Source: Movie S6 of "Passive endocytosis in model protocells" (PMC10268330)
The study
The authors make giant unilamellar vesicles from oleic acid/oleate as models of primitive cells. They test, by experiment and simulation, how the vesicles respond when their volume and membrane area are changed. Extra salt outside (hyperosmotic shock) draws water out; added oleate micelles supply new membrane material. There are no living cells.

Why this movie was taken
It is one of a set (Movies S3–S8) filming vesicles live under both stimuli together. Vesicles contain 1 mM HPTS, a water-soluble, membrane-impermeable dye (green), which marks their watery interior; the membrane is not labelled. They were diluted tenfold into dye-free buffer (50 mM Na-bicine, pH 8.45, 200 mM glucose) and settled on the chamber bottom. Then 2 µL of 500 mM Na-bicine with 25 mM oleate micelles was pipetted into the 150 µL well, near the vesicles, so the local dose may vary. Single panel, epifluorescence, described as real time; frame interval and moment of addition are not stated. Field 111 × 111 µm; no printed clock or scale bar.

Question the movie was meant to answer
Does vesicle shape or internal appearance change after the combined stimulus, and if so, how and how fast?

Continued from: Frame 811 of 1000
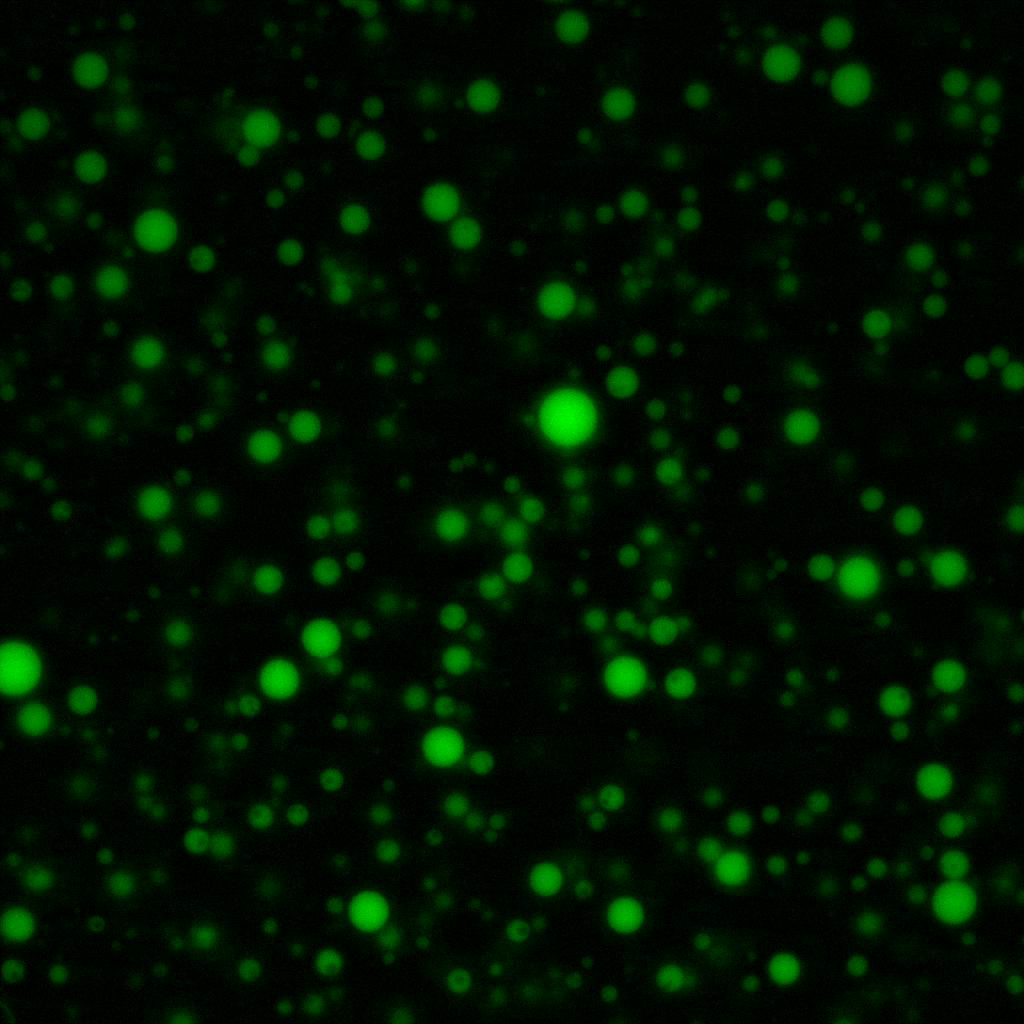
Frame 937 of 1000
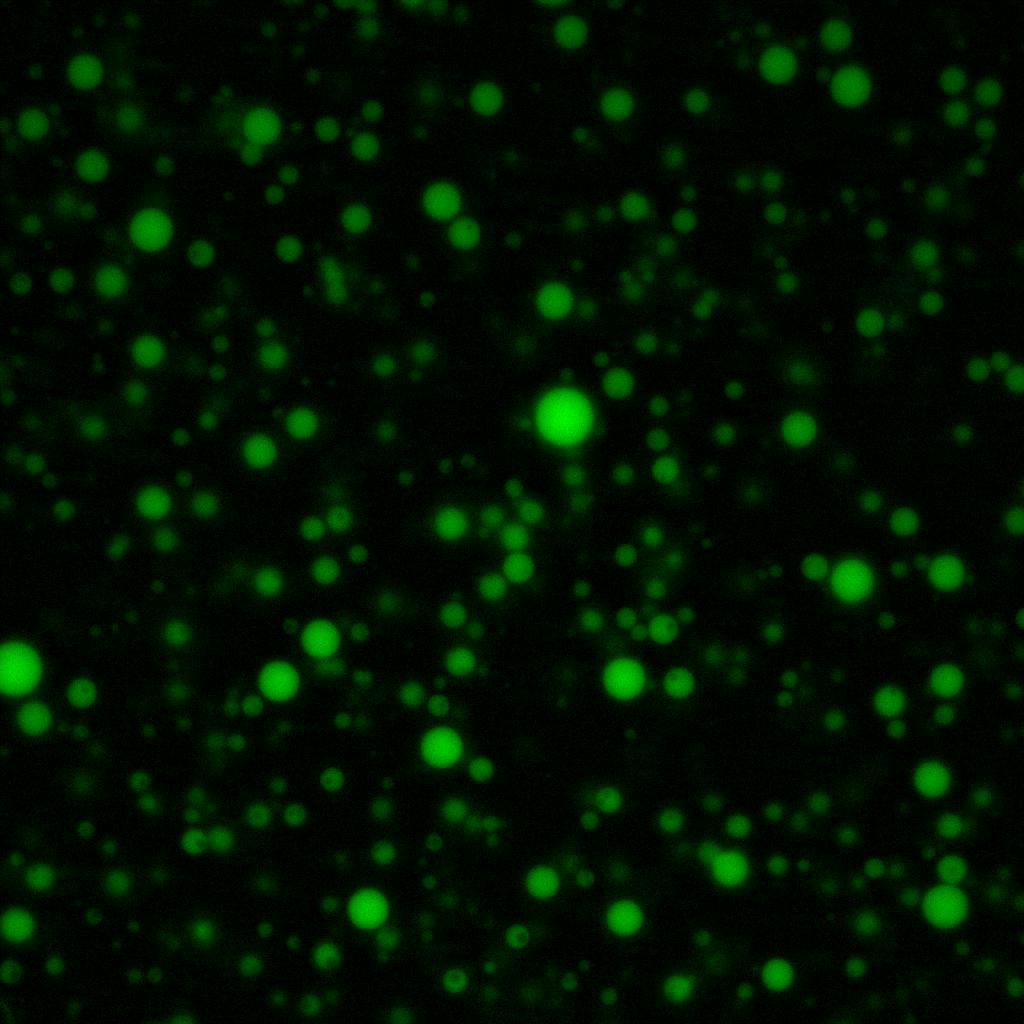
The protocells stay in mechanical steady state: outlines remain round, the largest hold their diameters and HPTS stays enclosed, so any net water or lipid flux is below what this view can resolve. Inner structures are the only part still visibly changing.

The mid-sized sac touching the large one at the lower right keeps its dark marking throughout, with shifting position and contrast. That persistence favours a lasting dye-poor pocket or inner vesicle over a dimple that is relaxing. The sac beside the large one below centre likewise keeps its single off-centre spot, and a similar sac farther up the right side carries one near its edge without any change in outline.

The sac beside the largest central vesicle looks nearly even at first, but between about frames 875 and 925 a dark mark shows at its rim before weakening again. Its pocket therefore may not have been lost; an inner structure carried to the edge, or out of focus, by diffusion or by the sac's rotation would look like this, though a shallow dimple at the rim can't be excluded. Touching pairs remain separate, and I see no division.

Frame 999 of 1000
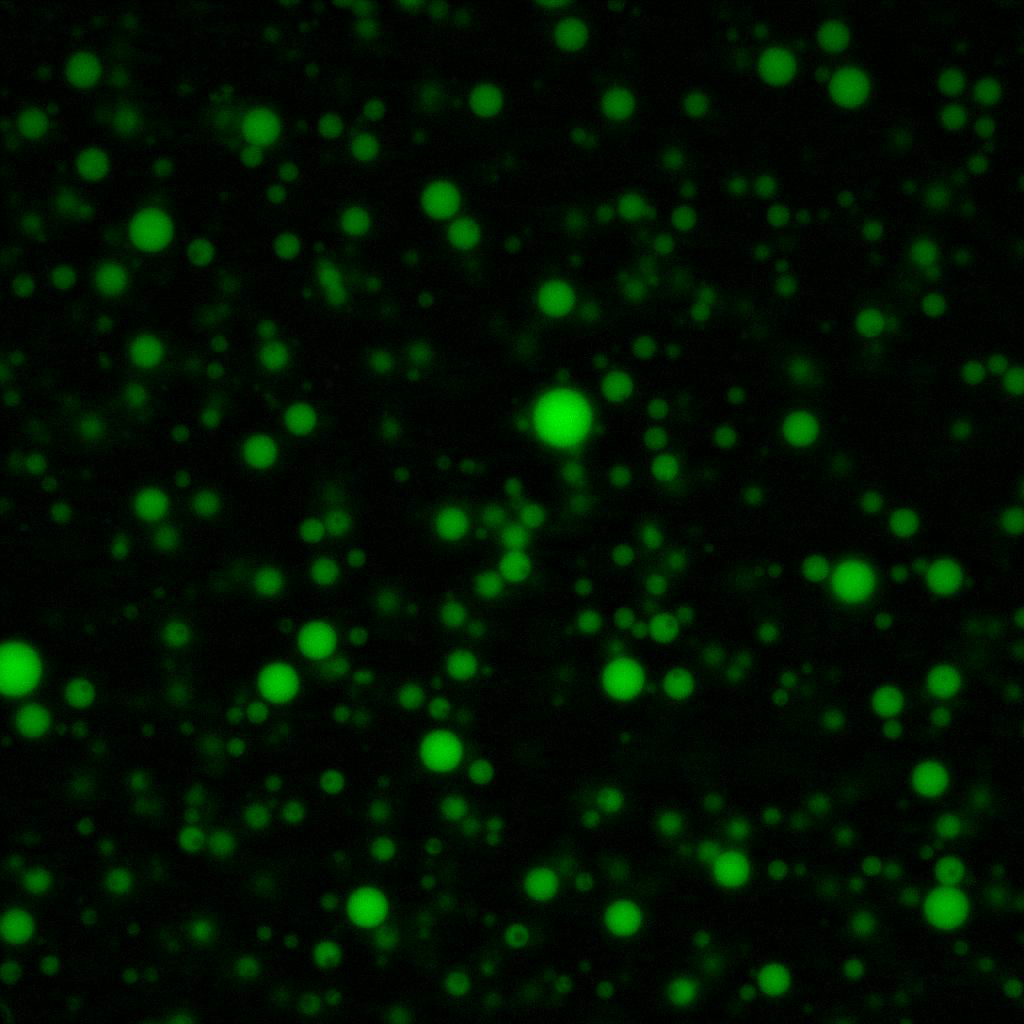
The protocells end the movie in the same mechanical steady state: outlines are round, the largest hold their diameters, HPTS stays enclosed, and touching pairs neither merge nor divide. Inner structures still turn or drift. The mid-sized sac touching the large one at the lower right keeps its dark spot, as do the sac beside the large one below centre and, more faintly, a small ringed sac near the lower edge, so these dye-poor pockets or inner vesicles are long-lived. In the similar sac farther up the right side the spot is weaker at unchanged width, which fits a structure leaving focus.

Across the movie, shape change was confined to roughly the first two-fifths: rods and ovals widened into discs, contracted into dim-centred cups, then rounded, many with small dark interiors. Infolding that stored surplus membrane probably explains this best. Fully mixed, the added salt would raise osmolarity only slightly, and the largest sacs narrowed by just 1–2% while the others reshaped. They did not widen as the others rounded, so water re-entering as a local dose dispersed finds no clear support as the cause, though it can't be excluded for smaller sacs. HPTS alone cannot show whether any pocket sealed.

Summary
These protocells are oleic acid/oleate bilayers enclosing HPTS. Osmosis sets their volume and lipid supply sets their area, so water loss plus micelle uptake should create surplus membrane. At frame 1 the largest sacs, about 6 µm, are round, while many smaller ones are already rods, bars or notched ovals. Between about frames 75 and 181 most rods widen into dim discs and then contract into compact sacs with a dark centre; larger mid-sized sacs become oval or dimmer at this time and go through the same steps between about frames 181 and 310. By about frame 433 nearly all are round, many with small dark interiors, probably infolded pockets or inner vesicles holding dye-poor outside medium. From then to frame 999 outlines stay round while the spots move, fade or return. The largest sacs narrow by only 1–2% by frame 433, HPTS stays enclosed, and I saw no clear division, fusion or widespread rupture. Infolding would store surplus membrane; water re-entering as a local salt dose dispersed is less likely to explain rounding, since the largest sacs did not swell back while the others rounded. Times are frame counts, since the frame interval is unknown.

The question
Largely answered for shape. Small and mid-sized sacs go from rods and ovals through discs and dim-centred cups to round outlines (compare frames 1, 121, 181 and 433), each sac contracting within tens of frames and the population within the first two-fifths. Internal appearance changes too, with rings around frames 91–181 and dark spots that last to frame 999 in several sacs. Companion Movie S7 of the same set shows mid-sized sacs starting round, deforming, and ending as spheres with clearer lasting dark compartments. The cause and absolute speed are not settled: the moment of addition and frame interval are unstated, frame 1 already contains deformed sacs, there is no untreated control here, and both stimuli act together. HPTS alone cannot show whether pockets sealed, and focus or rotation could explain individual spots.

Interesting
1. Rods shorten as they become discs and cups: the one beside the large round sac below centre goes from over 5 to about 3.6 µm between frames 75 and 121, and the one beside the largest central sac from about 4.5 to 3.6 µm between frames 121 and 181. Rotation of a rigid disc would keep its longest width, so real reshaping is nearly certain. A similar sequence of elongated sac, disc, cup and sphere is reported for decanoate vesicles after alkali was injected nearby [PMC9224789]. Test: fast confocal stacks with a membrane dye.

2. Spots come and go in sacs of constant width. The sac beside the large one below centre shows a dark centre near frame 121, looks even by frame 261, has a spot at frame 559, little at 685, and a spot again from about 705 to the end. The sac beside the largest central vesicle loses its spot by about frame 811, then shows a rim mark around frames 875–925. Drift or rotation of lasting inner structures fits better than reopening. Moderate confidence. Test: add a second impermeable dye outside, then dilute or quench it; only sealed compartments should retain it.

3. Visible deformation depends on size. As a group, sacs under about 2.4 µm are mostly round by frame 65, those of 2.4–3.0 µm by about 185 and those of 3.0–3.6 µm by about 305, with wide scatter between individuals, while the largest, of about 4 µm and more, barely deform. Higher surface-to-volume ratio could let water loss and lipid uptake act faster, though smaller sacs may have started less inflated. Fairly sure of the pattern, unsure of the cause. Test: track individual sacs by size from before addition, with salt and micelles given separately under controlled flow.

